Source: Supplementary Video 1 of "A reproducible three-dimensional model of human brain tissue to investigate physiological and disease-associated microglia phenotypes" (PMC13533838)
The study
The authors aggregate neurons, astrocytes and microglia, each differentiated separately from human induced pluripotent stem cells, into 3D cortical tissue cultures (3BTMs), and test how the cells in them look and behave, in healthy and Alzheimer's-modelling conditions.

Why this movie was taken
It is part of the basic test of microglial function. Microglia express membrane-bound eYFP (shown in grey), which outlines cell bodies and processes; neurons and astrocytes are not labelled. The matching figure uses 3-month-old cultures of the wild-type line SA2. A brief high-power laser exposure (750 nm, one frame) damages a spot about 9 µm wide and 1 µm deep; the spot is not marked in the frames. Live two-photon imaging of z-stacks (1 µm steps, 950 nm excitation). Single panel, 23 frames, printed clock 0.00 to 16.50 min, so about 45 s apart. Scale bar length is not printed; the matching figure uses 20 µm.

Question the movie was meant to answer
What, if anything, do the microglia and their processes do after a small local injury, and at what times?

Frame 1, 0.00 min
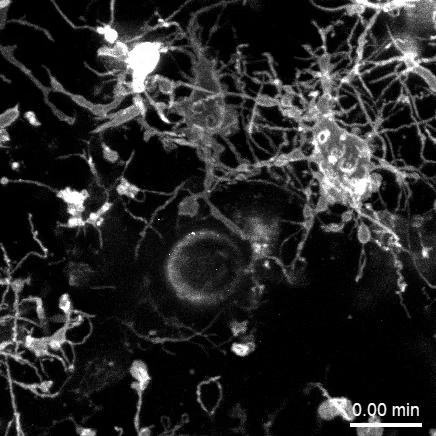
Microglia, the resident immune cells of this human cortical culture, survey the tissue around them through fine branches, and membrane eYFP lets us follow those branches among unlabelled neurons and astrocytes. In rodent brain tissue, constant surveillance and targeted outgrowth toward damage are separate modes of motility [PMC5783715]: damaged cells leak ATP and ADP, and P2Y12 receptors steer nearby processes to the injury [PMC6916289]. The laser spot tests whether iPSC-derived microglia can do the same.

At time zero, the microglia are heterogeneous. One large cell has many thin, branching processes and bright ring-like structures over its body, possibly vesicles or overlying membrane. A compact, very bright cell bears ruffles, as the same cell does throughout the paper's surveillance recording of this field without an injury (Supplementary Video 4). A few bulbous tips are also present already, so neither ruffles nor bulbs by themselves signal damage.

Amid sparse processes lies a smooth, hazy ring with a dark interior, absent from that surveillance recording and so probably the fresh injury. It may be a laser-induced bubble or autofluorescent damaged material, which laser wounds leave in mouse tissue [PMC7769883], although it is about 18 µm across rather than 9 µm if the bar is 20 µm. Several processes pass close by, but none clearly encloses it, and one frame cannot show whether any has begun responding.

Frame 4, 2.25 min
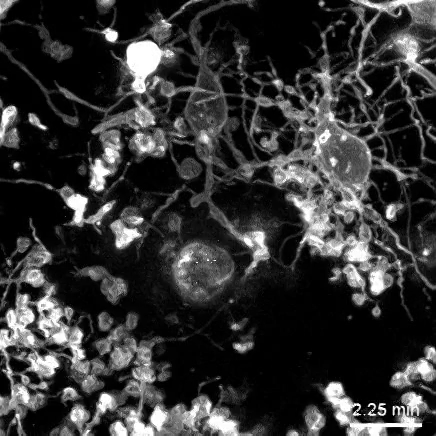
Within 2.25 min the microglia polarise their processes toward the hazy ring, which strengthens the case that it marks the injury. Ruffled bulbs, few at the start, become more numerous by 0.75 min. They then multiply into a broken front around the ring, and some sharpen as if entering from other depths. Net inward movement of the membrane is slight in the first 45 s, then rises to about 3 µm/min among the outer processes if the bar is 20 µm; the same field recorded without injury (Supplementary Video 4) shows bulbs too but almost no net inward drift.

Cell bodies stay put. The large cell masses bulbs on its injury-facing side but keeps fine branches on the far side, so this is directed outgrowth rather than general swelling. Local actin assembly probably drives it, guided by ATP/ADP through P2Y12 as in living brain, though neither is shown here. The compact bright cell does the reverse on its far side: its ruffles are lost by 2.25 min, leaving a smooth outline, as bulbs gather below it toward the injury.

Most bright rings over the large cell's body have gone, so many were probably overlying membrane folds or processes rather than vesicles. The injury ring has shrunk by about a third and filled with textured signal, possibly collapsing damaged material. One bright process ending lies close beside it, but the main front has not arrived.

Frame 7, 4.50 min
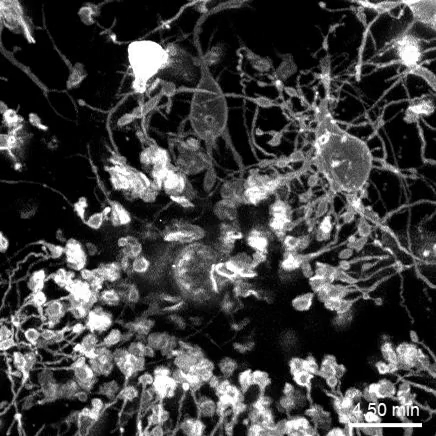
The microglia now close in on the injury from nearly every side, and the first membranes reach it. Bulbs advance at roughly 3–5 µm/min if the bar is 20 µm, trailing slender stalks that in places lead back beyond the field. The bulbs are therefore enlarged process tips, probably actin-rich, and several cells must be contributing. Convergence from so many directions fits a diffusible attractant spreading from the wound.

At the ring's edge, the bright ending seen earlier gives way to folded sheets by 3.75 min, and flattened membranes lie along other parts of the rim by 4.50 min. The tips probably spread on meeting damaged material, the start of a barrier, but gaps remain and no engulfment is visible.

The large cell's body stays fixed while bulbs leave its flank, exposing their stalks. The spindle-shaped cell's injury-facing process instead shortens, or leaves the imaged depth, so not every branch visibly extends. The ring is dimmer and partly obscured.

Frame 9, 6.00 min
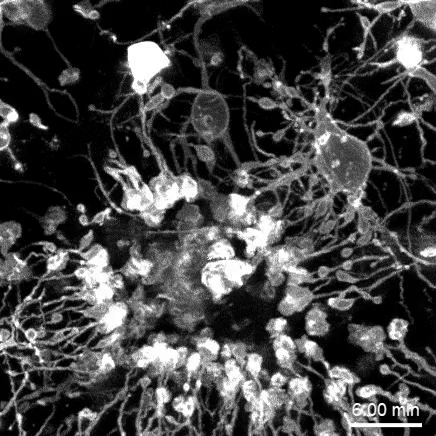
Microglia shift from approaching the injury to covering it. At the ring's edge, the folded sheets thicken into a lobed mass by 5.25 min, which spreads over that flank by 6.00 min. Dim, textured membrane replaces the rest of the ring's outline between those times, probably tips flattening over it from several sides or depths. A gap persists between the injury and the front converging from the large cell's side and below, so the barrier is incomplete, and covering is not proof of engulfment.

Elsewhere, bulbs keep closing in at a few µm/min and crowd into fewer, larger clusters. Ground they held is now crossed by bare, nearly parallel stalks, so membrane is probably concentrated at moving tips rather than filling the whole territory.

The large cell's body and far-side branches hold position. The spindle-shaped cell becomes rounder as its upper taper narrows. It also varies between rounded and tapered in the recording of this field without injury (Supplementary Video 4), so this may be ordinary shape change or a shift in imaged depth rather than part of the response.

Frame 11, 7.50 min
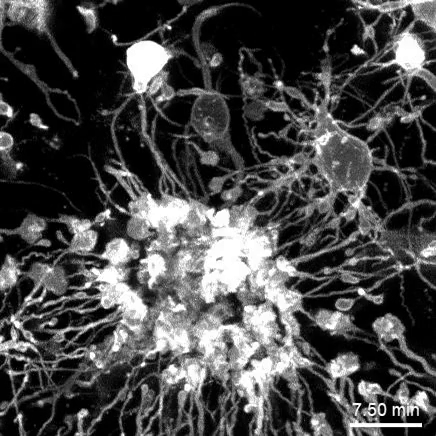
The microglia now join their separate fronts into a nearly continuous cover over the injury. The lobed mass meets the front from the large cell's side by 6.75 min, and the remaining gap mostly fills between then and 7.50 min as bulbs from below push in at a few µm/min. Small dark pockets persist, and the dimmer centre remains textured, so sealing is not proven. Individual bulbs become hard to separate, probably because their membranes fold and overlap through depth rather than fuse.

Behind this cover, long bare stalks converge like spokes, showing that most tips have arrived while their cell bodies stay put. Some bulbs on the outer flanks are still in transit, so recruitment is staggered, perhaps by distance. The compact bright cell sends several stalks into the cluster while the rest of its surface stays smooth, so its visible outgrowth is mostly aimed at the wound. The large cell retains its far-side branches, so its reach toward the wound still does not require full retraction elsewhere.

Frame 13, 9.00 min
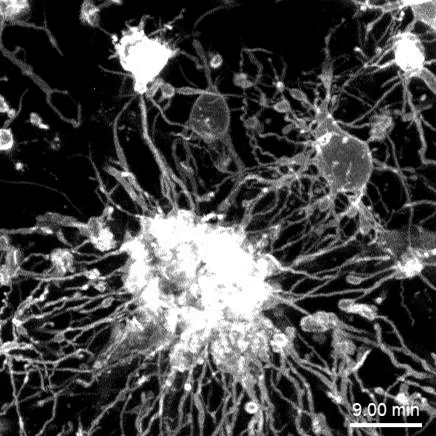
The microglia now compact the cover instead of merely adding to it. Most dark pockets close by 8.25 min, and by 9.00 min opposite edges of the cluster have drawn in at about 4 µm/min if the bar is 20 µm, leaving a smaller, far brighter mass with a slightly dimmer patch. Packed and overlapping membrane probably explains the brightness, although saturation hides whether the injury is sealed or engulfed. Tips may still be crawling inward or contracting together through actomyosin; the stalks extend into the vacated space while cell bodies stay put.

A broad, faint sheet on the flank away from the large cell may be a flattened lamella, and late bulbs outside still approach, some elongating along their path.

The compact cell, smooth since 2.25 min, sprouts spikes by 8.25 min and a ruffled crown by 9.00 min, mostly facing away from the injury. It ruffles in this way throughout the recording of the field without injury (Supplementary Video 4), so it is probably resuming a resting habit that paused while its stalks grew toward the wound, rather than making a new response to damage. The spindle-shaped cell's upper process thins and fades, by withdrawal or by leaving the imaged depth.

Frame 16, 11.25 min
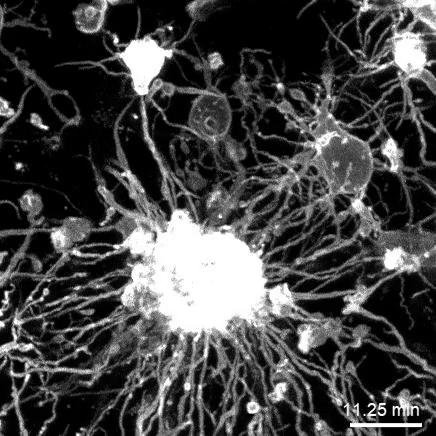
Compaction nears completion as the microglia draw the last loose membrane into one tight mass over the injury, about 35 µm across by 10.50 min if the bar is 20 µm. The lobed front below is pulled in mainly by 9.75 min, exposing a fan of stalks; the lower edge then moves little. The dimmer patch narrows to a curved slit by 10.50 min and nearly vanishes by 11.25 min, as if folds were being pressed together, but saturation still hides whether anything is engulfed.

Recruitment continues. Bulbs from both sides reach or nearly reach the rim, one at roughly 6 µm/min, while others follow farther out. Attractant is therefore probably still present, or its signal outlasts it.

The compact cell's ruffled crown shrinks as slender processes lengthen away from the wound, so its far side stays active in a different form while its stalks remain in the cover. The spindle-shaped cell keeps a ring in its body that has been visible at the same place for several minutes. That persistence favours a vesicle over a membrane fold passing above it.

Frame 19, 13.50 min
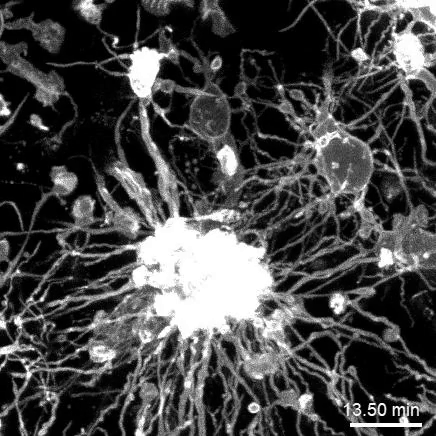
The microglia have largely stopped compacting and now hold and reinforce the cover over the injury. The mass keeps nearly the same extent while a late bulb merges into its rim by 12.00 min, and net inward movement around it falls close to zero. Small dark pockets reopen on its side away from the large cell, so the folds are still being rearranged. On the same flank, the faint sheet broadens, probably membrane spreading around a crowded core.

Recruitment persists but is less uniform. Some late bulbs still come inward at roughly 2–5 µm/min if the bar is 20 µm, others drift sideways across existing stalks, and processes farther out swell into broad tips. One bright ending instead moves from the cover's edge away from the injury, toward the base of the spindle-shaped cell. That cell's own lower process remains visible beside it, so this is probably another process's tip, whether growing outward or withdrawing.

The compact cell narrows, its bright area falling by about a quarter, while its stalks gather into a thicker trunk, perhaps shifting cytoplasm and membrane toward the wound. Small ruffles reappear on its far side at 12.00 min, consistent with continued surveillance-type activity there.

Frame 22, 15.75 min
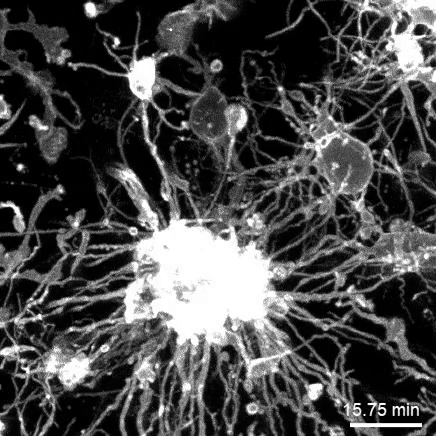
The microglia maintain the cover, but the net flow of membrane toward it has stopped and slightly reversed, to roughly 0.4 µm/min outward around the mass if the bar is 20 µm. This suggests a weakening attractant gradient, crowding at the wound, or both. The central mass spreads by only about 10%, its pockets on the side away from the large cell enlarge and a small lobe pushes out there, so its folds are still being remodelled.

On that flank the faint sheet frays into strands as a bright bulb at its outer edge enlarges and moves away from the injury at about 4 µm/min. Membrane is probably being withdrawn into this bulb; dark round spaces within it by 14.25 min could be vacuoles or folds. Farther out, a broad process beyond the compact cell still extends a tip inward, while several nearby bulbs stall or thin.

The compact cell's body and trunk both slim, perhaps after passing membrane into the cover. The bright ending beside the spindle-shaped cell travels past its base, trailing a thin stalk that runs back to the cover's edge. A tip leading a stalk in this way is probably growing outward.

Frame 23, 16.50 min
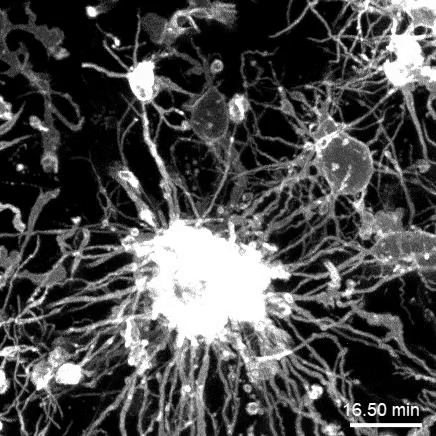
By 16.50 min the microglia still keep a dense cover over the injury, but its edge is being remodelled. The pocketed left-hand lobe breaks up within 45 s, leaving strands and a gap where the mass's edge now lies roughly 7 µm farther in, if the bar is 20 µm. Folded membrane brightens just outside the gap, so some of the lobe has probably peeled outward while the rest was drawn in.

At the lower left, the retreating bulb rounds up and smooths as textured lobes separate on its outer side, consistent with surface tension rounding a membrane-packed tip. The bright ending beside the spindle-shaped cell still travels away from the wound, and the compact cell shortens a far-side process. Yet the upper-left broad process still advances as its tip narrows.

Overall, the large cell's body stayed put while microglial processes converged, covered the site by about 7.5 min and compacted by 11, without proof of engulfment.

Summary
Microglia survey this culture through fine processes. In rodent brain tissue, ATP/ADP from damaged cells acts on P2Y12 receptors to steer these processes [PMC6916289]; a similar attractant and local actin assembly probably act here, but neither is visible. At 0.00 min a hazy ring, probably the injury, has no clear enclosure. From 0.75 min nearby processes bear more and more ruffled bulbs, and by 4.50 min bulbs from many cells advance from nearly all sides at roughly 3–5 µm/min (assuming a 20 µm bar). Folded membrane lies at the rim by 3.75 min and more flattens there by 4.50 min. The separate fronts join into a nearly continuous cover by 7.50 min, which then compacts until about 10.50–11.25 min, leaving radial stalks. Net inward movement is close to zero by 12–13.50 min and slightly outward after that, while the dense cover persists to 16.50 min as its edge is remodelled and some tips retreat or stall. The large cell's body holds its place and keeps its far-side branches, so it responds with processes rather than by migrating.

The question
The movie largely answers the question: microglial processes converge on one site within minutes and cover it. The 4.50 min frame shows converging bulbs, 9.00 min the compacting cover with its stalks, and 13.50 and 16.50 min its persistence. The earlier 0.75 and 7.50 min frames time the onset and near-closure. The paper's surveillance recording of this same field (Supplementary Video 4) serves as a comparison: over 10 min the microglia ruffle and form bulbs, but there is no ring, no shared target and almost no net inward drift. That strongly supports a response to the damage.

The answer is only partial on mechanism and outcome. The injury is unmarked, the order and interval of the two recordings are not given, and this is one field. Saturation hides the core, so sealing or engulfment cannot be judged. Signalling, later resolution and reproducibility are also untested.

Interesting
1. The compact cell ruffles at first, becomes smooth from about 2.25 to 7.50 min while it sends stalks to the wound, then ruffles again on its far side from 8.25 min. It ruffles throughout the recording without injury, so the pause may be the wound effect, perhaps because the stalks draw on the same membrane or actin. The pause is clear but seen in one cell, and its cause is a guess. An actin or Rac reporter, with and without P2Y12 blockade, would test this.

2. Some tips travel outward late, including a bulb drawing away from the flank opposite the large cell and one passing the spindle-shaped cell, while others still advance. The attractant may be fading, or crowded tips may be losing contact. I am fairly sure of the reversal, unsure of its cause. An extracellular ATP sensor and a second laser injury would help separate these.

3. A broad structure at the field's edge beyond the large cell brightens slowly from the first minutes. A cell body lies at that same place in the surveillance recording, so it is probably a resident cell coming into the imaged depth, with ruffles passing over it, rather than one migrating in. Another cell body, about 26 µm from the ring's site in that recording, is not seen at any time here; depth, movement or loss could each explain it. A nuclear label and larger z-stacks would decide.

